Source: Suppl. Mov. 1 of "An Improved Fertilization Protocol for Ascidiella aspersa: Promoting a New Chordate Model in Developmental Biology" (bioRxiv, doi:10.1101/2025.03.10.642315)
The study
The authors revise how eggs and sperm of this transparent ascidian are dissected out, how the chorion is removed and how the eggs are inseminated. In their protocol, dechorionated eggs in seawater receive a large amount of undiluted sperm.

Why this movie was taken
To try the protocol for live imaging of signalling around fertilization. Unfertilized eggs were injected with GCaMP6s mRNA, which they translate before fertilization; GCaMP6s is a calcium sensor (green, brighter when calcium rises). Single panel; the two large round objects are taken to be eggs. A green intensity bar is at the right edge. A clock is printed at top left (apparently h:min:s): the first frame reads 0:22:09.067; the last is hard to read and may not follow in order, so the duration is unsure. The clock's zero point, the moment of sperm addition, frame interval, microscope and scale are not given.

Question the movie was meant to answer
Does the calcium signal in the eggs change during the recording, and if so where, when, and how does the timing compare between eggs?

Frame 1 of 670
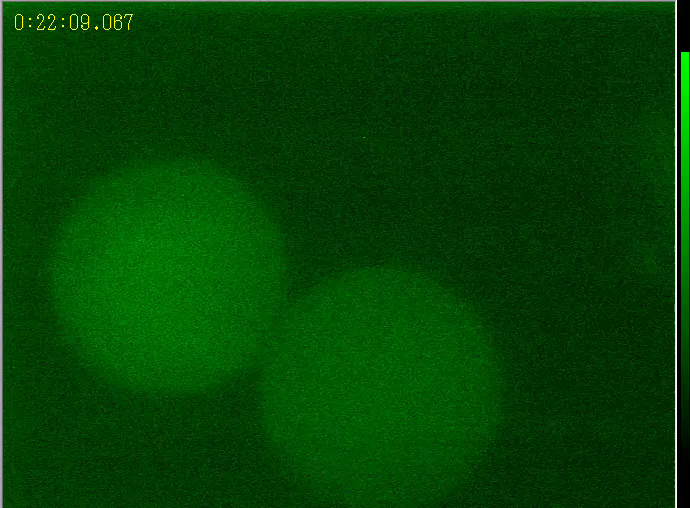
Two dechorionated *Ascidiella* eggs lie side by side, each loaded with GCaMP6s that it translated from injected mRNA, so each egg reports its own cytosolic calcium. Ascidian eggs in general wait in metaphase of meiosis I. In other ascidians, sperm fusion delivers a factor that drives IP3 production, and the endoplasmic reticulum releases calcium in a wave that starts near the sperm entry site and crosses the egg. That first wave triggers a contraction of the cortical actomyosin, and later repeated calcium waves accompany the completion of meiosis and polar body extrusion. The movie tests whether eggs prepared by this protocol produce such signals, and whether neighbouring eggs do so together or each on its own schedule.

For now both eggs look calcium-quiet: the sensor glows dimly and fairly evenly through each round cell, with no bright cortical patch or wavefront and no obvious contraction. One egg is brighter than its neighbour, probably because it holds more sensor, though higher calcium or a different focal depth could also explain it. A single frame cannot separate an unfertilized egg from one resting between calcium rises, and because the clock's zero is unknown, 22 minutes does not settle it. Each egg's later change should therefore be judged against its own baseline.

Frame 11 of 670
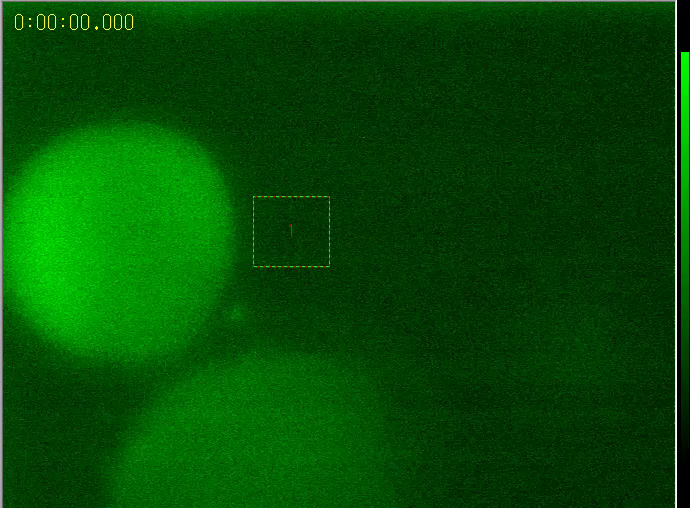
The brighter egg probably has elevated calcium on one side as the recording starts: GCaMP6s is brightest along the flank facing away from its neighbour and falls off gradually across the cytoplasm. A calcium wave caught partway across, with the endoplasmic reticulum already releasing on that flank, would look like this. Unevenly distributed sensor, uneven illumination or tilted focus could too, and only movement or decay of the gradient will separate them. The neighbouring egg is dimmer and shows no comparable hot side, so any rise here is not obviously shared.

The jump in brightness and position is not a response that unfolded between these frames. The clock held at 0:22:09.067 through the opening and now reads 0:00:00.000, so the earlier quiet view is probably a late moment shown first, not a resting baseline. Nothing yet shows whether it contains the same two eggs, so no change over 22 minutes can be read from the pair of views.

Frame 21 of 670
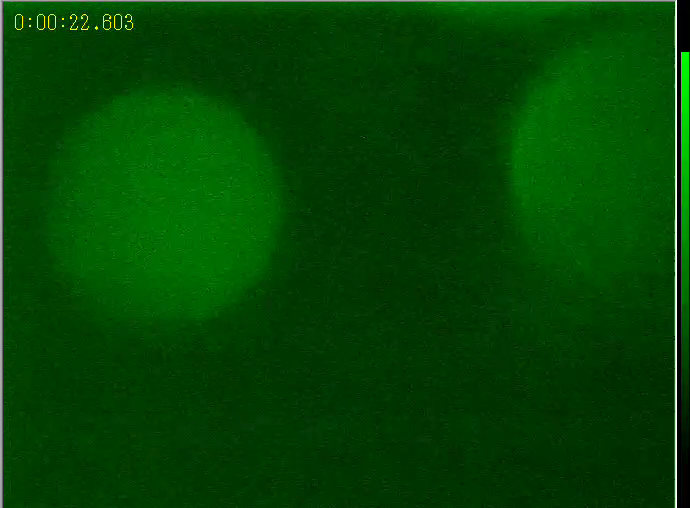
The first egg brings its calcium down within about 14 seconds. GCaMP6s fades first on the side toward its neighbour, lingers on the outer flank at 4 seconds, and is low and nearly even by 14 seconds. The neighbour barely changes meanwhile, so bleaching or a general illumination change cannot easily explain the fall, and a fixed sensor gradient becomes unlikely. This was probably the end of a calcium rise, with pumps returning calcium to the endoplasmic reticulum. The late-clearing flank may be where a wave arrived last or where release was strongest; the onset was missed, so neither its origin nor a sperm trigger is shown.

The field then shifts, bringing in a third egg on the left. The first egg and its neighbour keep the same spacing as they move together, so the two eggs now in view are the newcomer and the former neighbour, now rightmost. Both are dim, and the first egg has almost left the view.

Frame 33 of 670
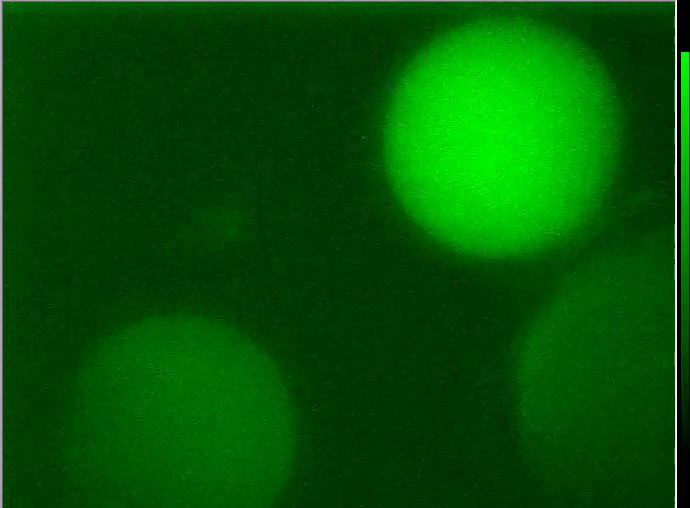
The uppermost egg fires a calcium wave, and this time the onset is caught. It is dim just before, then at 40.8 seconds GCaMP6s brightens on the flank facing the rightmost egg and grades off across the cytoplasm. By 45 seconds the whole egg is bright, and it is still high in the current frame, with the starting flank perhaps slightly dimmer. A front crossing an egg in seconds is much faster than calcium diffusion alone, so released calcium, probably with IP3, is likely triggering neighbouring endoplasmic reticulum to release in turn.

The other two eggs stay dim, ruling out a focus or lamp change and showing that each egg fires on its own schedule. No contraction is obvious.

This is the first egg brought back into view, since it holds the same place relative to the rightmost egg as at the start. It has therefore fired again less than half a minute after recovering, like the repetitive waves of fertilized ascidian eggs, although any sperm trigger remains unproven.

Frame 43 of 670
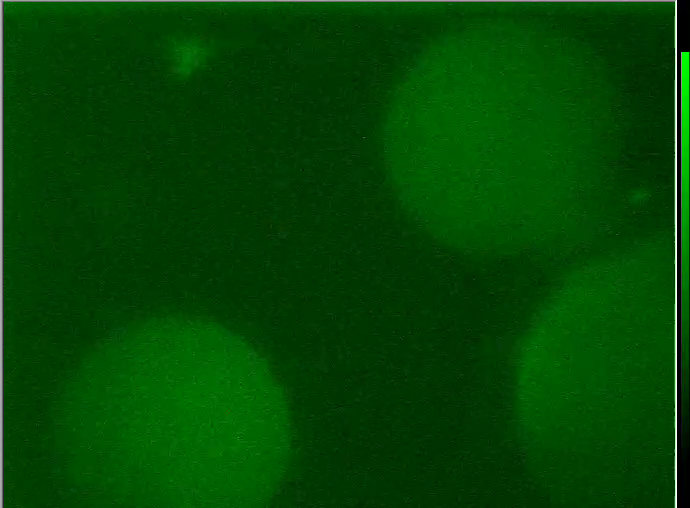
The uppermost egg ends its calcium rise as a wave of recovery that follows the path of the onset. GCaMP6s dims first on the flank that fired first, and by 57.6 seconds the signal is still high only on the opposite side, away from the rightmost egg. A few frames later the whole egg is dim and nearly even. Each region probably stays high for a similar time before release shuts off and pumps refill the endoplasmic reticulum, so the cytoplasm that rose first clears first. The rise swept the egg within about 4 seconds, but part of it was still high 17 seconds after onset, so recovery is slower, though sensor kinetics may stretch it.

The same flank of this egg also cleared last at the start of the recording. That supports reading it as the place the earlier wave reached last, and suggests that both waves started from a similar side.

The other two eggs show no wave and no lasting change. The egg that fired stays round, with no obvious contraction.

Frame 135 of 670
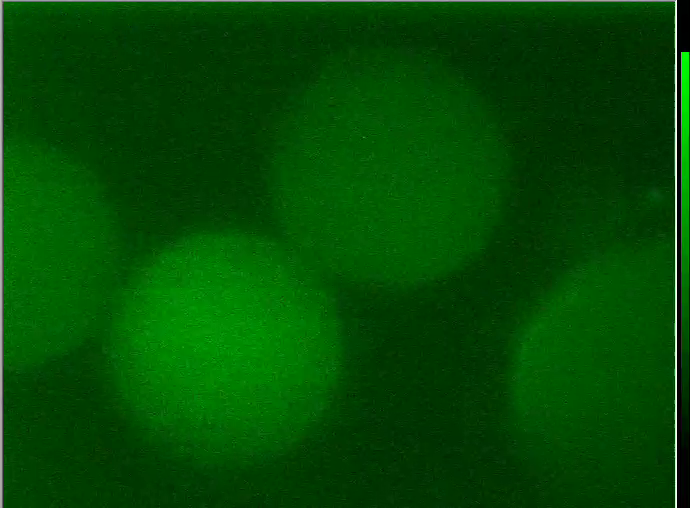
The egg now between the other three is the one that fired at 41 seconds, and it is a calcium oscillator whose releases are speeding up. It stays in view throughout, peaking again at about 1:54, 2:54, 3:34 and 4:06, so its gaps shorten from about 67 to 60, 40 and 33 seconds. The front's starting flank differs from rise to rise. The latest rise begins before the egg has fully recovered and climbs over some 20 seconds nearly everywhere at once, with no clear front; it is now falling. Shortening intervals could reflect building IP3 or endoplasmic reticulum that is easier to trigger. The pattern fits fertilized ascidian eggs in general, though sperm entry is still not shown.

A new egg, entering uppermost, also fires. At 3:01 a front divides it, with the flank nearer the leftmost egg bright and the far side dark; by 3:12 all of it is high while its oscillating neighbour is falling. A weaker, partial rise peaks near 3:34, when the neighbour also peaks, but the new egg then stays quiet through the neighbour's 4:06 rise, so the two are not locked together.

The leftmost and rightmost eggs show no wave; they may be unfertilized, or between rises longer than those seen here.

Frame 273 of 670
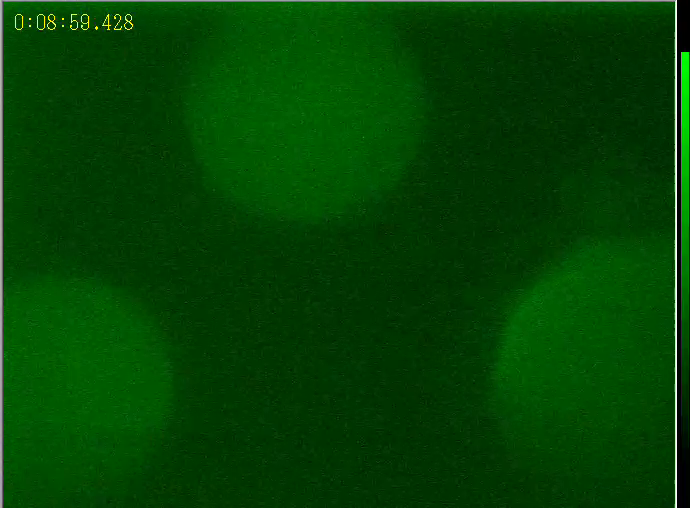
Two eggs go on oscillating, and in one of them calcium circulates. Near 6:24 the uppermost egg fires, starting on one flank. Instead of clearing, a bright patch stays on the far flank, then travels around the cell, about two thirds of a turn in some 40 seconds, ending near 7:09. Calcium in the egg never returns to baseline in between. This is probably a re-entrant wave, with release re-invading endoplasmic reticulum that has just recovered; cell rotation would not make the patch fade and regrow or start from a firing front.

The lower-left egg is the same oscillator as before, peaking near 5:10, 5:42, 6:36, 7:09, 7:52 and 8:31. The uppermost egg peaks near 4:26, 5:46, 6:24, 7:05, 8:05 and 8:35. From 5:42 each rise in one egg falls within about 4 to 13 seconds of one in the other. The leading egg changes, so similar periods explain this as well as coupling.

The recovery pattern also changes. Near 7:44 calcium rises on the lower-left egg's flank toward the rightmost egg, and that same flank clears last near 8:08. The rule I proposed earlier, that the region rising first clears first, therefore does not hold generally; longer release near the start could explain it.

The leftmost egg leaves the view after about six minutes without firing, and the rightmost shows no wave. Both active eggs are now dim.

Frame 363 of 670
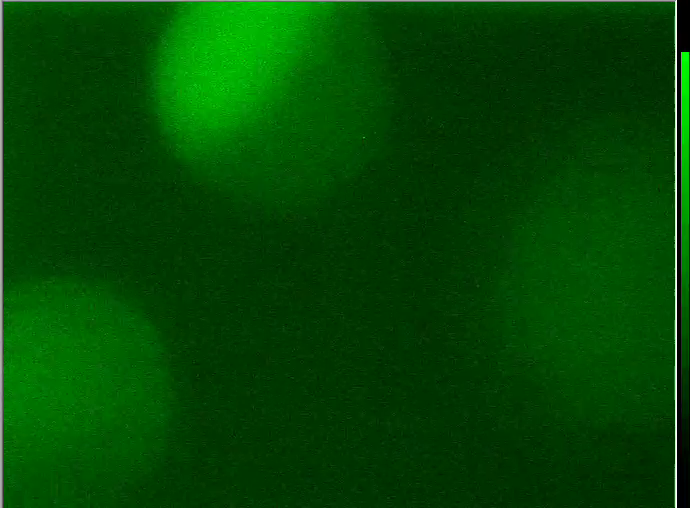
Two eggs still cycle calcium through release and recovery, but they now fall out of step. The lower-left egg peaks near 9:16, 9:41 and 10:36, then not again until about 11:58. Its last gap is about 80 seconds, against roughly 25 to 55 seconds before, and the last rise looks weaker, although part of the egg is cut off. The uppermost egg keeps its pace, peaking near 9:29, 10:07, 10:48 and 11:21, with a new onset now at 12:06. The slower egg may be making less IP3, or refilling its endoplasmic reticulum more slowly.

The uppermost egg alternates two kinds of release. A longer rise fills it near 10:48, beginning on the flank facing away from the lower-left egg and lingering there as the rest clears. A shorter rise follows near 11:21 as a patch that sweeps about half way round the cell in some 12 seconds. The shorter rises are probably waves running through cytoplasm that has only partly recovered. Now a sharp front marks the flank facing away from the rightmost egg, so the starting site varies; the pacemaker may have moved, or the egg rotated.

The rightmost egg shows no wave; its dimmer, blurred outline fits a focus change better than falling calcium.

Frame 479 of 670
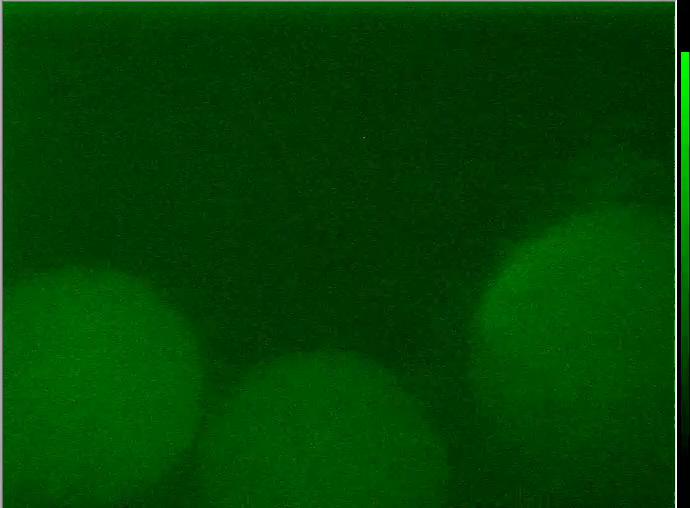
The middle egg, the former uppermost one followed continuously as it drifts down, releases calcium in pairs. It peaks near 12:14 and 12:43, 13:46 and 14:16, then 15:09 and 15:38. The two rises of a pair are about 30 seconds apart and the peaks of successive pairs are separated by about 55 to 65 seconds. The second rise is lower and shorter each time, and in the first pair a faint patch links the two as it moves round the cell. The second release probably draws on endoplasmic reticulum that is only partly refilled. Successive pairs also reach lower peaks, so release seems to be weakening, though part of the egg leaves the view near the end. At 15:01 a rise starts on its flank toward the left egg. The present quiet, under 30 seconds, is no longer than the usual wait between pairs.

The left egg, the former lower-left oscillator, has not fired since about 11:58. At over four minutes, this silence far exceeds any of its earlier gaps, so its oscillation has probably stopped.

The rightmost egg again shows a brighter flank facing the others. That rim has had about the same brightness whenever the egg is in focus since the first minute, so it reflects focus or uneven sensor rather than a new release.

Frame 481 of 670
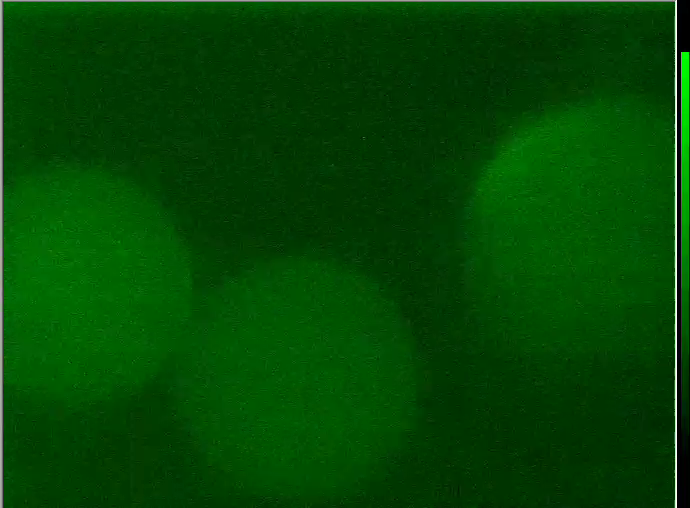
None of the three eggs shows a new calcium wave over these roughly four seconds (by frame-rate estimate). The eggs move together by a similar amount, which fits the field being repositioned rather than any contraction or cell movement.

The rightmost egg keeps its brighter GCaMP6s flank in the same place relative to its own outline, so a fixed unevenness in illumination is a poor explanation. That flank does not spread across the cytoplasm, although the earlier caught onset filled an egg in about this time. Since the rim has looked alike whenever in focus, uneven sensor or tilted focus fits it best; steady local calcium cannot be excluded.

The middle egg stays dim and even, about half a minute after its last peak and still within its usual wait between pairs. The left egg stays dim too, without a front.

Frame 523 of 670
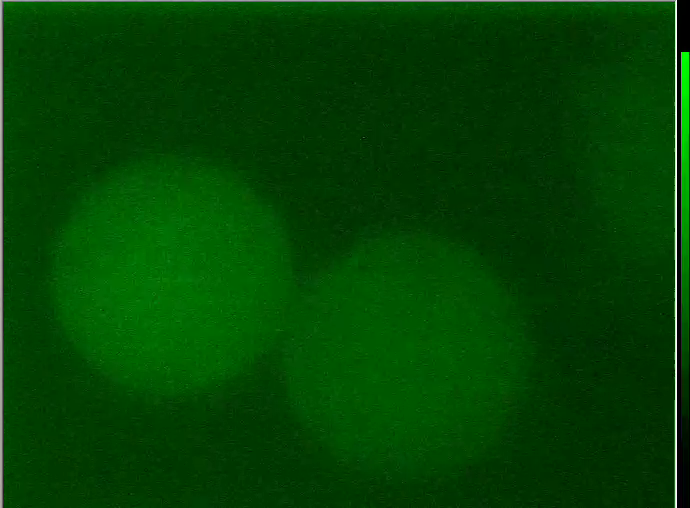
The middle egg releases calcium once more, but only weakly and only in part of the cell. GCaMP6s stays low and even until about 17:04, then rises in the middle of the egg at about 17:08, peaks near 17:15 and is back near rest by 17:26. The brightening spreads outward from the centre but fades toward the rim, which hardly changes, and the peak is about 1.3 times the resting level against about 2 times for its earlier full waves. The release probably began near the pole nearest to or farthest from the objective and died out before crossing the egg. The gap since the previous peak is about 97 seconds, longer than any before in this egg. In other ascidians, calcium oscillations cease as the egg exits meiosis; declining IP3 production could similarly be weakening this egg, but no meiotic stage is visible here.

The left egg shows no front or pulse and has now been silent for over five minutes. Its level steps up slightly as the field shifts it in from the edge, so that extra brightness reflects position or focus rather than calcium. The rightmost egg's bright flank fades as the egg blurs and leaves the view.

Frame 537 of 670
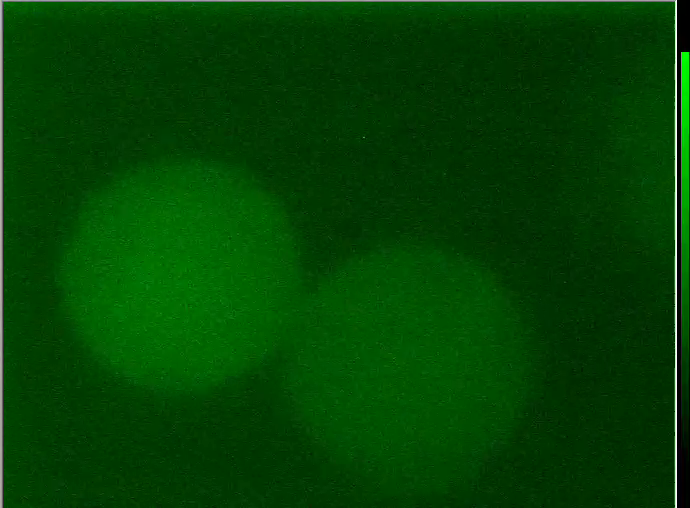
Neither egg in view fires over this half minute (by frame-rate estimate). The middle egg keeps its GCaMP6s signal low and even, as expected if its endoplasmic reticulum is between releases and pumps are holding cytosolic calcium down. About 40 seconds have passed since its last, weak peak. A second release of a pair would have come about 30 seconds after the first, so that partner is missing. A wait of this length is otherwise normal for this egg, so this alone does not show that it has stopped. Falling IP3 production remains a guess.

The left egg holds its steady, brighter level with no front or pulse, now for about six minutes since its last release, consistent with an oscillator that has ended. Both eggs stay round, with no contraction or polar body visible. The rightmost egg is too blurred and cut off to judge.

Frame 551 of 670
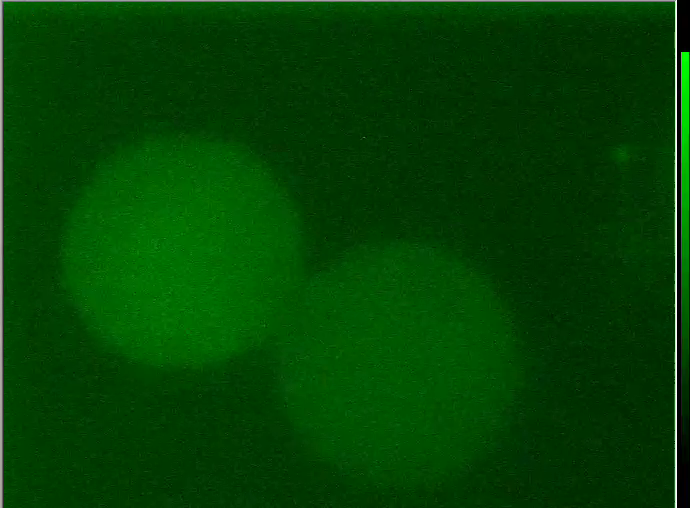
Neither egg fires over this further half minute (by frame-rate estimate), so calcium release stays quiet in both. The middle egg keeps GCaMP6s low and even throughout, presumably with its endoplasmic reticulum refilled and pumps holding cytosolic calcium down. It last peaked near 17:15, so just over a minute has passed. That is about as long as its usual wait between pairs and still short of its previous gap of about 97 seconds, so an end to its oscillations is not yet shown.

The left egg stays evenly brighter without a front or pulse, now more than six minutes after its last release. This strengthens the reading that its brightness is sensor content or focus, and that its releases have stopped. Both eggs remain round, with no contraction or attached polar body to show their meiotic stage. The rightmost egg has left the view.

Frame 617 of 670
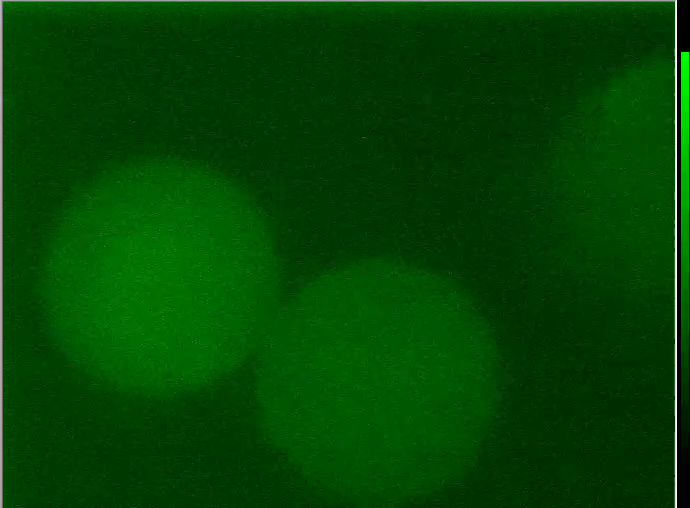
The two eggs in full view stay calcium-quiet throughout, until about 20:22 (by frame-rate estimate from a clock reading 19:46). The middle egg keeps GCaMP6s low and even, with its endoplasmic reticulum presumably retaining calcium. Its last, weak peak was near 17:15, so it has now been silent for about three minutes, nearly twice its longest earlier gap. Its oscillations have therefore probably ended rather than slowed. The left egg remains evenly brighter without a front or pulse, over eight minutes after its last release, so sensor content or focus is still the best explanation of its level.

The rightmost egg re-enters with a brighter flank facing the others, as it has shown whenever in focus. That flank stays put for about a minute and a half, well beyond any release in the active eggs, without spreading, and fades only as the egg blurs. This favours focus or uneven sensor, though sustained local calcium cannot be excluded.

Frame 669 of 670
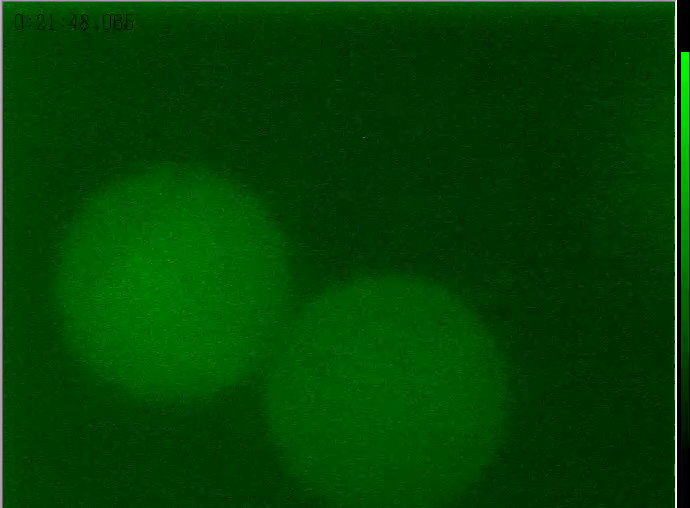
Neither fully visible egg releases calcium again before the recording ends at 21:48, so both oscillations have very probably stopped. The middle egg's GCaMP6s signal stays low and even, and it has now been quiet for about four and a half minutes, nearly three times its longest earlier gap of about 97 seconds. Falling IP3 production, as at meiotic exit in other ascidians, would fit, but no polar body is visible.

The left egg stays evenly brighter with no pulse, almost ten minutes after its last release. Its glow shows that it still holds sensor, so silence here is not loss of the reporter. The third egg blurs out of view and never showed a convincing release.

This quiet, unequal pair closely matches the opening view stamped 22:09 in place and brightness, so that view probably shows these two eggs some 20 seconds later.

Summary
*Ascidiella* eggs carrying GCaMP6s repeatedly raise and clear cytosolic calcium, probably through IP3-driven release from the endoplasmic reticulum followed by pumping back. Four eggs pass through the view. The first is already high at the clock's zero, fires a wave at 41 seconds that fills it within about 4 seconds, and keeps firing. It makes 16 rises, with gaps of about 25 to 80 seconds, the last near 11:58. A second oscillator, in view from about 2:57, makes 19, with gaps of about 25 to 80 seconds until 15:38 and a last, weak and partial rise near 17:15. The other two eggs never fire while in view. The former oscillators are then quiet to the printed 21:48. The opening view stamped 22:09 matches that closing pair, so it is probably the end shown first.

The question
Yes, the calcium signal changes, and the timing can be compared because the eggs can be followed through the field shifts. Most rises start on one flank and cross the egg. The first egg speeds up over its first four minutes, with gaps shortening from about 67 to 33 seconds. From 5:42 to about 9:30 each rise in one oscillator falls within about 15 seconds of a rise in the other, with the leader changing. They then diverge: the first egg stops about five minutes before the second. Similar periods explain the near match as well as coupling does. The rightmost egg stays silent through long views, and its bright rim is constant whenever in focus; the leftmost is silent for its six minutes in view. The movie shows neither sperm entry nor unfertilized controls, so fertilization as the trigger is inferred. In *Phallusia*, fertilization makes the egg elongate and then form a bulge that is absorbed over about 14 minutes (PMC10866705). These eggs stay round to within about 3%, so any such change was earlier, small or out of view.

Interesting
Both oscillators fire in pairs. A longer rise is followed about 30 seconds later by a shorter, usually lower one, then a gap of about 40 to 65 seconds; this holds in the first egg from 5:10 and in the second from about 8 minutes. Incomplete store refilling could weaken the second release. Confidence in the pairing is high, in the cause low; an endoplasmic-reticulum calcium sensor would test it.

Calcium circulates in the second oscillator. Near 6:30 to 7:09 a bright patch travels about two thirds of the way round the cell without the egg returning to baseline, and shorter second rises near 11:21 and 12:43 also sweep round. The second rise of a pair may be a re-entrant wave. Confidence in the circulation is high, in re-entry moderate; faster volume imaging with a fixed cortical mark would separate it from moving pacemakers or egg rotation.

Release weakens before it stops. The second egg's last rises become lower, and the final one starts in the middle of the egg and never reaches the rim. Falling IP3 at meiotic exit could do this, and the silent eggs could be unfertilized. Confidence in the fading is fairly high, in either cause low; imaging chromosomes and polar bodies, with IP3 uncaging in silent eggs, would test both.

